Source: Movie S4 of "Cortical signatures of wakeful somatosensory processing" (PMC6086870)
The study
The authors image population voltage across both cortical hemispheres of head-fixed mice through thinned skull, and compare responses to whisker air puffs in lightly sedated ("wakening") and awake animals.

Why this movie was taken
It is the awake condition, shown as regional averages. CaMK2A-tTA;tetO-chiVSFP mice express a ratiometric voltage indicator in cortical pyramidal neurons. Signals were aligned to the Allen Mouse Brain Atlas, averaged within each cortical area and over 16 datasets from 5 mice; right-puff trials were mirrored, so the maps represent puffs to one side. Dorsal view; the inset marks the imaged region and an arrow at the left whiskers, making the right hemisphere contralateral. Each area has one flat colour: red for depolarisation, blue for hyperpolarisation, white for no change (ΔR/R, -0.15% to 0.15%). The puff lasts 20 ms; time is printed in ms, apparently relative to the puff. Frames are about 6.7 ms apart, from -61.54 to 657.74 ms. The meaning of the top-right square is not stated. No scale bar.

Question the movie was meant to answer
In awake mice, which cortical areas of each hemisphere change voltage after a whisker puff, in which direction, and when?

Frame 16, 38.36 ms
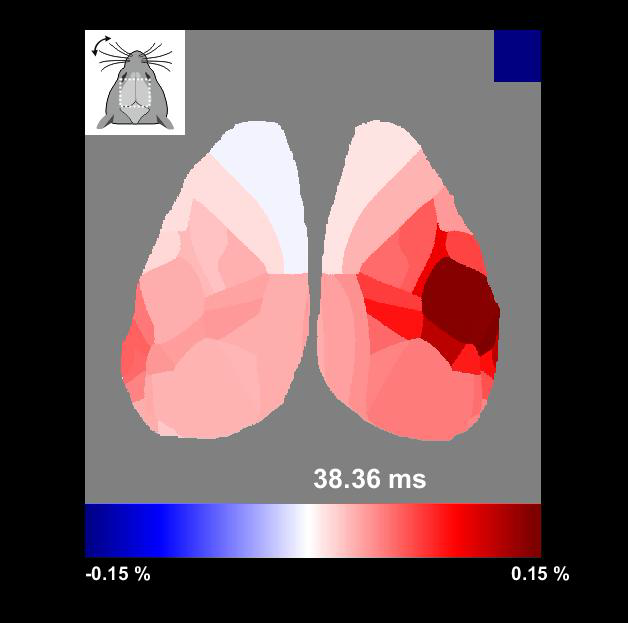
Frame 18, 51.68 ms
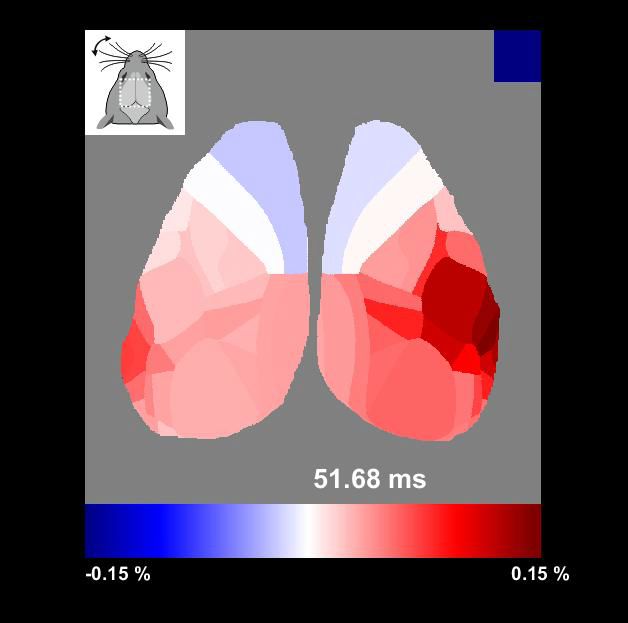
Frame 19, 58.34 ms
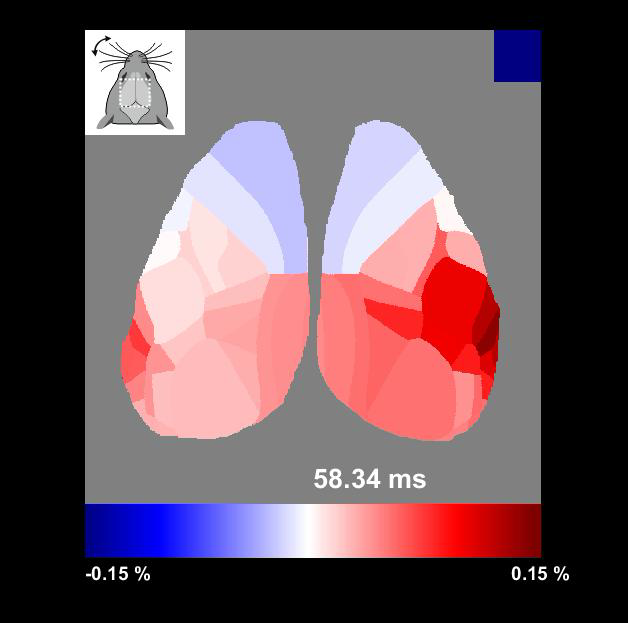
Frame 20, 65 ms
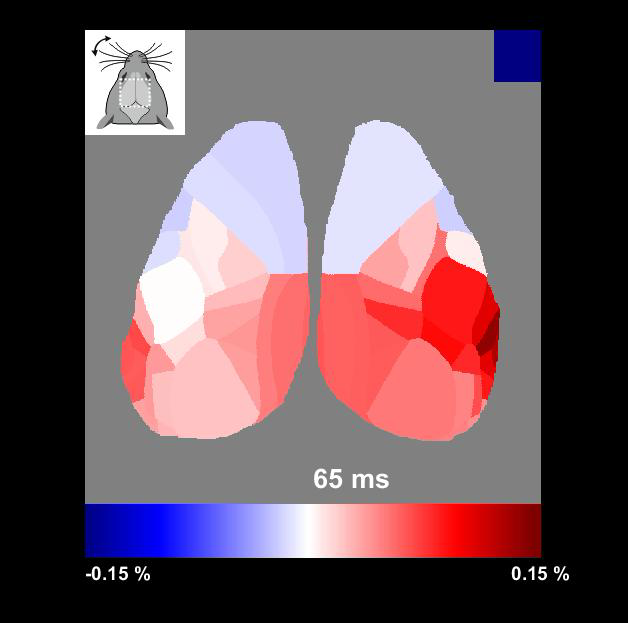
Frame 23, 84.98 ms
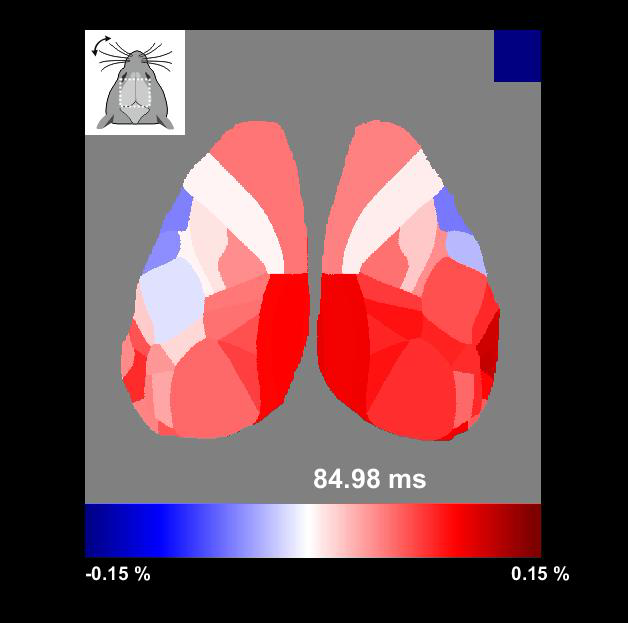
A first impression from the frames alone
Early hyperpolarisation seems to move from medial frontal cortex outward to lateral sensorimotor cortex, and lifts in nearly the same order. The notes treat the frontal, motor, face and ipsilateral barrel dips separately, but the frames fit one ordered sequence. Secondary motor cortex dips first (ipsilateral just below baseline at 38.36 ms, both sides clear at 51.68-58.34 ms). Primary motor cortex follows (below baseline at 58.34-65 ms). Face and mouth areas begin at about 58-65 ms and are lowest near 78-85 ms, and the ipsilateral barrel field is below baseline at 78-91 ms. Recovery runs secondary motor (by 78 ms), primary motor (85 ms), ipsilateral barrel (98 ms), rear face (about 118-125 ms), front face (about 138 ms). Inference: this could be a travelling wave of inhibition or withdrawn excitation, perhaps motor-to-sensory suppression gating orofacial cortex. Alternatively, a common dip is unmasked and then covered by a depolarising wave that arrives later in lateral areas.

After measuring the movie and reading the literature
Post-puff voltage dip runs from midline outward
On average in awake mice, a whisker puff is followed by a brief voltage dip that bottoms out first near the front midline and about 30 ms later at the face areas on the side; the authors already reported this order, and the movies cannot prove that it is a travelling wave.

The files hold only grand averages, so whether the sequence exists in each mouse, and what causes it, is untested.

What is seen: after a whisker puff in awake mice, secondary motor cortex reaches its lowest voltage at 56-57 ms, primary motor cortex at 65-66 ms, ipsilateral barrel field at 79 ms, and nose and mouth areas at 84-88 ms. Baseline is regained at 71-72, 83-84, 97, 111-124 and 142-146 ms. Nine of ten areas dip; the contralateral barrel field does not. The motor-to-face order holds in both hemispheres. The ipsilateral barrel field is an exception to 'same order': last down, but up before the face.

In the pixel movie, trough time rises smoothly from midline to edge (rho about 0.9). Inside individual atlas areas, 9 of 11 show the same direction, but two lateral ones reverse, so the gradient is mainly medial and flattens at the side.

Wave or overlap? The awake fall itself is staggered before the late depolarisation is large, and simulations of a simultaneous dip with the measured early and late components never produced the observed trough shift (0 of 648; maximum 20 ms). This favours a staggered dip. Against that, three stationary components with free shapes fit 99.2% of the signal, and the same model also fits a synthetic travelling dip, so overlap is not excluded. In the wakening movies 12 of 12 areas fall below baseline within 53-60 ms, yet trough and recovery keep the midline-to-face order: recovery order does not require a staggered start and probably reflects the late depolarisation.

A warning about the frontal signal: at 45-65 ms the blue ends at a nearly straight transverse edge across both hemispheres, off any atlas border, with a step as large as the motor dip. A vessel or suture adding an optical or motion component is my inference. The gradient continues behind the edge, so it cannot explain the whole sequence. Two sleep-like awake recordings were kept in the average (Fig. S3) and could distort it.

The result is published. The abstract, Results and Discussion state the order, and Fig. 5C marks the troughs; the authors suggest inhibition. What they leave out is recovery order in words, the within-area gradient, the overlap alternative and the edge. The nearest other paper opened found whisker-evoked orofacial suppression in trained mice, with secondary motor cortex excited. Interest is low because the main finding is the paper's own headline.

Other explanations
1. Overlap of fixed components with a common dip (about 20%). For: free-shape three-component fit; wakening down-crossings together. Against: 0 of 648 constrained common-dip simulations reproduce the trough shift.
2. Optical, motion or bone contribution as the main cause of the frontal dip (about 15%; likely as a contributor). For: in Movie 3 the early frontal blue ends at a nearly straight transverse edge crossing both hemispheres near row 97, off any atlas border, stepping about 0.03-0.045% over a few pixels in the middle strips, with a bright line along it. The step peaks at 51-65 ms, is smaller in the wakening movie, and row noise does not change across it. A faint dark transverse line lies there in Fig. 3A-iv; suture or vein is my guess. Vessel outlines appear from about 98 ms. Against: the gradient persists behind the edge (rho 0.94-0.95), and face and barrel dips lie beyond it.
3. Mixture across mice or sessions (about 10%). For: Supplementary Fig. S3 shows varied awake traces and marks two sleep-like ones kept in the average; these could add a late dip. Against: nothing decisive; no per-dataset maps.
4. Noise, colour saturation or duplicated frames: excluded.

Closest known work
PMC6086870 (source; opened, main text read nearly in full): same data and same order. It is the nearest known result. Left over: the recovery order in words, the within-area latency gradient, the frontal edge.
PMC8285666 (Esmaeili 2021; passages opened): whisker-evoked orofacial suppression in calcium signals and spikes. Differs: trained task, strongest in expert hit trials, secondary motor cortex excited, no motor-to-face order of dips.
PMC8410938 (passages opened): whisker puff in awake Butterfly mice hyperpolarises forelimb cortex at about 120 ms. Differs: no motor-to-face sequence in the passages read.
PMC7615062 (abstract opening only): apparent MEG travelling waves explained by two discrete sources; same caution, different signal.
PMC10102016 (abstract opening only): motor cortex gates sensory distractors; bears on the gating idea only.

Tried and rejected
Three-component separable fit as wave-versus-overlap test: non-discriminating. One- and two-component fits: fail on latency. Late amplitude alone as cause of latency: partial r only -0.25 and -0.39. Constrained common dip: 0 of 648. Averaging or coverage seam as cause of the edge: no noise change. Error-function edge fits: unstable in several strips, replaced by direct step differences. A fully continuous gradient over the whole cortex: narrowed, because 2 of 11 areas reverse. My earlier draft favoured pure overlap; the simulation moved me towards a staggered dip.

